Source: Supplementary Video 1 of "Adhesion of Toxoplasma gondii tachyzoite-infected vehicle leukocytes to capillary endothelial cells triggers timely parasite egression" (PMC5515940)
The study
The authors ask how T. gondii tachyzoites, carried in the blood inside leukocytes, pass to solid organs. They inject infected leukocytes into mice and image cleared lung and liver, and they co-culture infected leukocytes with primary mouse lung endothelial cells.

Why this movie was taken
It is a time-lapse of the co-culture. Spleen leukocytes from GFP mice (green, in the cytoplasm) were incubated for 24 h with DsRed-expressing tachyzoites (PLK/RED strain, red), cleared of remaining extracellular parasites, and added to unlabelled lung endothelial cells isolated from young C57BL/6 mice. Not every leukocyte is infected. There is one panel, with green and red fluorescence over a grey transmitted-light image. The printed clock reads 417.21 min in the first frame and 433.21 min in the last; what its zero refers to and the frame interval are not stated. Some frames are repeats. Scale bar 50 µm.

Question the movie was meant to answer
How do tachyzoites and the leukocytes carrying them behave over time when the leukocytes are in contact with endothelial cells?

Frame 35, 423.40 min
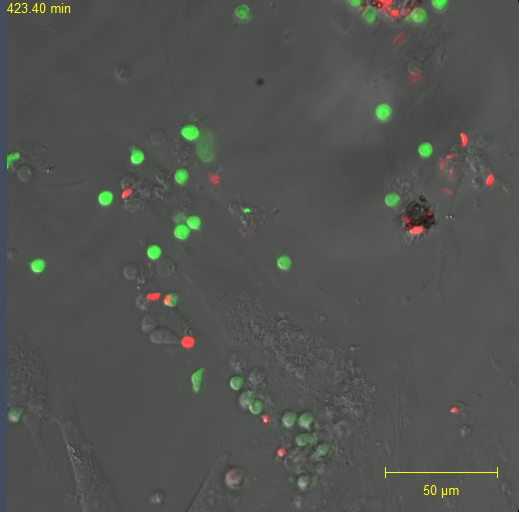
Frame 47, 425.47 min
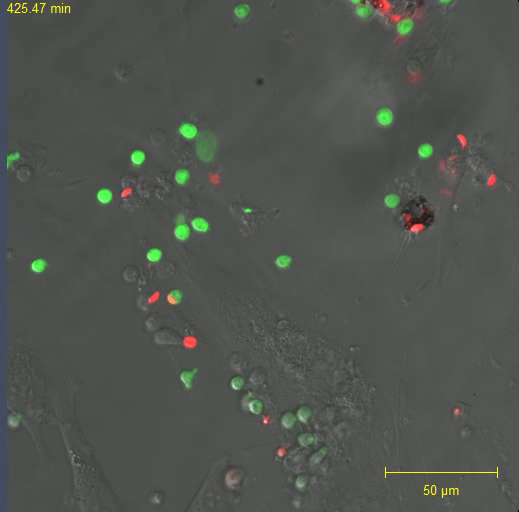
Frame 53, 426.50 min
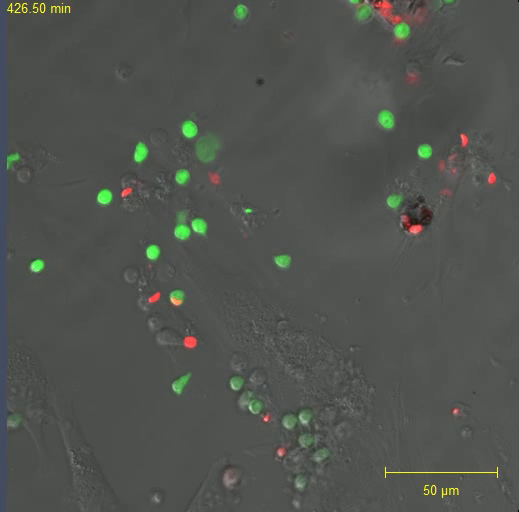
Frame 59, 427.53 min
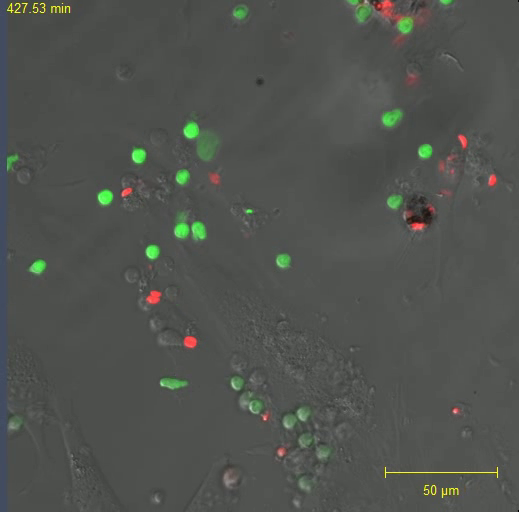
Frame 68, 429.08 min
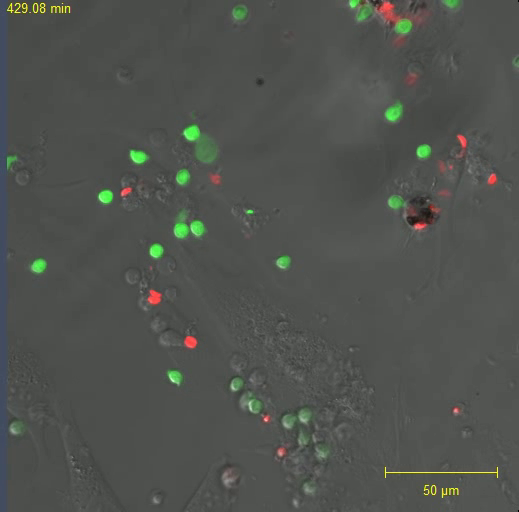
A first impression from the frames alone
Host GFP is kept while the parasite is part-way out, then lost within one clock step: the parasite may plug its own exit. Seen: at 427.02 min the DsRed body projects from the side of the leukocyte through a narrow part, and the rest of the host is still filled with GFP. At 427.53 min the parasite lies outside and the host is a pale round ghost, while neighbouring leukocytes keep their GFP. Established: in other work tachyzoites secrete a pore-forming protein at egress, whose action on the host plasma membrane is uncertain. Inference: large-scale permeabilisation did not precede emergence here. The parasite may seal the hole while crossing, so cytosol escapes only when its rear clears the membrane. This is one event sampled about every 30 s, so the exact order within the last step is unknown.

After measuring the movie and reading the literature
Host cell empties after its parasite half emerges
In one filmed escape, a Toxoplasma parasite was about half outside its white blood cell while the cell still held its green protein, and 31 seconds later the parasite was out and the cell was empty; one event at this speed cannot show that the parasite acts as a plug.

What cannot be settled comes first. The plug idea needs faster imaging, a host-membrane marker, an impermeant dye and several single-parasite escapes. None can be run on these files, and Video 1 holds one escape.

That escape is real, 1 of 1. Two consecutive images 31 s apart show the carrier with integrated GFP of 14.7, 15.2 and 15.2 thousand at 425.98, 426.50 and 427.02 min, then nothing. A separate window gives 13,112 then 76, while a bright neighbour goes from 22,474 to 21,021. The carrier is not saturated and a pale outline stays behind. About half of the parasite's projected area is outside the green outline at 427.02. The narrow part reported by the first reader is where the parasite touches another already outside; no constriction is resolved at the host border.

Seen: bulk loss of GFP did not precede partial emergence in this cell, subject to projection in one focal plane. Untested: how the membrane opened, whether small pores came first, whether the parasite sealed the hole. By inference, with assumed diffusion and hole size, such a cell drains in about five seconds, so a quick crossing caught by one image needs no seal.

Video 2 runs at about 7.7 s per image. Three infected monocytes lose most GFP over about two to four images with 0-9% of the red area outside the former outline while it falls. This does not show retention until a parasite is half out, 0 of 3. One measurement leans the other way: in event a about 5% of the red lies outside with 77% of the GFP left, although the fall had begun one image before. A further measurement weakens the comparison itself. A census of 43 green cells flagged 3 of 8 red-positive and 1 of 35 red-negative cells. The latter, a small cell with no visible parasite, also faded within a few images, so quick GFP loss is not specific to escape, and the monocytes may simply have lysed. Green is partly saturated there, and these cells may be CMFDA-stained.

The source paper prints the sequence in Fig. 2e and says GFP leaked out at egress, calling it cytolytic. Figs 1, 3 and 4 and Supplementary Fig. 2 add no timing of leak against exit for this event. The nearest other paper opened shows PLP1-dependent permeabilisation with immobilised parasites and leaves PLP1's part at the host membrane unknown.

Verdict: observation confirmed and already in the paper's figure. What is left as new is a remark on order from one event. A plug stays possible at about 10-15%; fast exit followed by rapid drainage is favoured at about 60%.

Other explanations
1. Parasite plugs its exit until its rear clears (first reader). About 15%. For: no GFP loss with about half the body outside, 1 of 1; and in Video 2 event a, at frame 426, about 5% of the red area is outside with 33.5 of 43.4 thousand green (77%) left. Against: that GFP had already dropped to 34.8 thousand one image earlier with no red outside; in events b and c GFP fell to under a tenth with at most 9% and 0% of the red outside the old outline; no constriction at the host border; release at rear clearance is unresolved. The three monocytes limit a general rule and do not refute the Video 1 event.
2. Projection: parasite already outside or over the cell edge, host lysed afterwards. About 13%. For: single plane with orange overlap. Against: a crescent inside the cell outline at frames 44-53.
3. Small pores or host-driven death first, rupture later. About 10%. For: abrupt GFP loss in a cell with no visible parasite. Against: no GFP loss before emergence in Video 1. No dye, untested.
4. Artefact of focus, bleaching, saturation or repeats: under 2%.

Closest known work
Nearest: PMC5515940 (source, opened): same event, same images, GFP leakage called cytolytic. Left as new: only the remark that GFP was still full with about half the parasite outside, 1 event.
PMC4223073 (opened at passages): ionophore-treated infected cells become PI-permeable with parasites immobilised, dependent on PLP1; PLP1's part in disrupting the host plasma membrane 'remains unknown'. Same: membrane damage at egress. Differs: induced, HFF cells, fixed endpoint, small dye; permeabilisation without exit, the opposite order.
PMC7522308 (passages): review, TgPLP1 in vacuolar and host-cell egress, LDH readout.
PMC6152992 (passages): PLP1-dependent host damage in premature egress.
PMC8265663 (passages): bulk LDH release.
PMC6893294 (passages): constriction and ring junction at INVASION.
PMC11934331, PMC2563030 (passages): motility and egress, no leak timing in the passages read.
PMC7566142 (title and abstract opening only): plug proposed for malaria parasites in red cells; a different structure.
No paper on sealed exit was found; the searches cover titles and abstracts of open papers only.

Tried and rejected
Constriction at the crossing point: none at the host border.
Gradual leak before exit: none; carrier GFP rises beforehand.
Visible GFP plume: none.
Focus, bleaching, saturation: rejected with neighbours.
Order in Video 2: ten red-positive cells tracked by hand-picked start; a, b, c lose GFP abruptly; e fades slowly and i loses its track.
Automatic census of Video 2: 43 green cells tracked, 8 red-positive. It flagged 3 of 8 red-positive and 1 of 35 red-negative. It is imperfect: cell b was flagged at frame 412 although its loss is at 114-123, so that time is a tracking error. The red-negative flag (341,155) is real by eye: a small cell bright at frame 139 is nearly gone by 151 and absent at 160, beside a bright infected cell that stays. Loss of focus or detachment cannot be excluded for it.
Motile-cell track in a check failed and was not used. A contour script ran out of memory, redone in a check. First scale-bar reading wrong, corrected in a check.

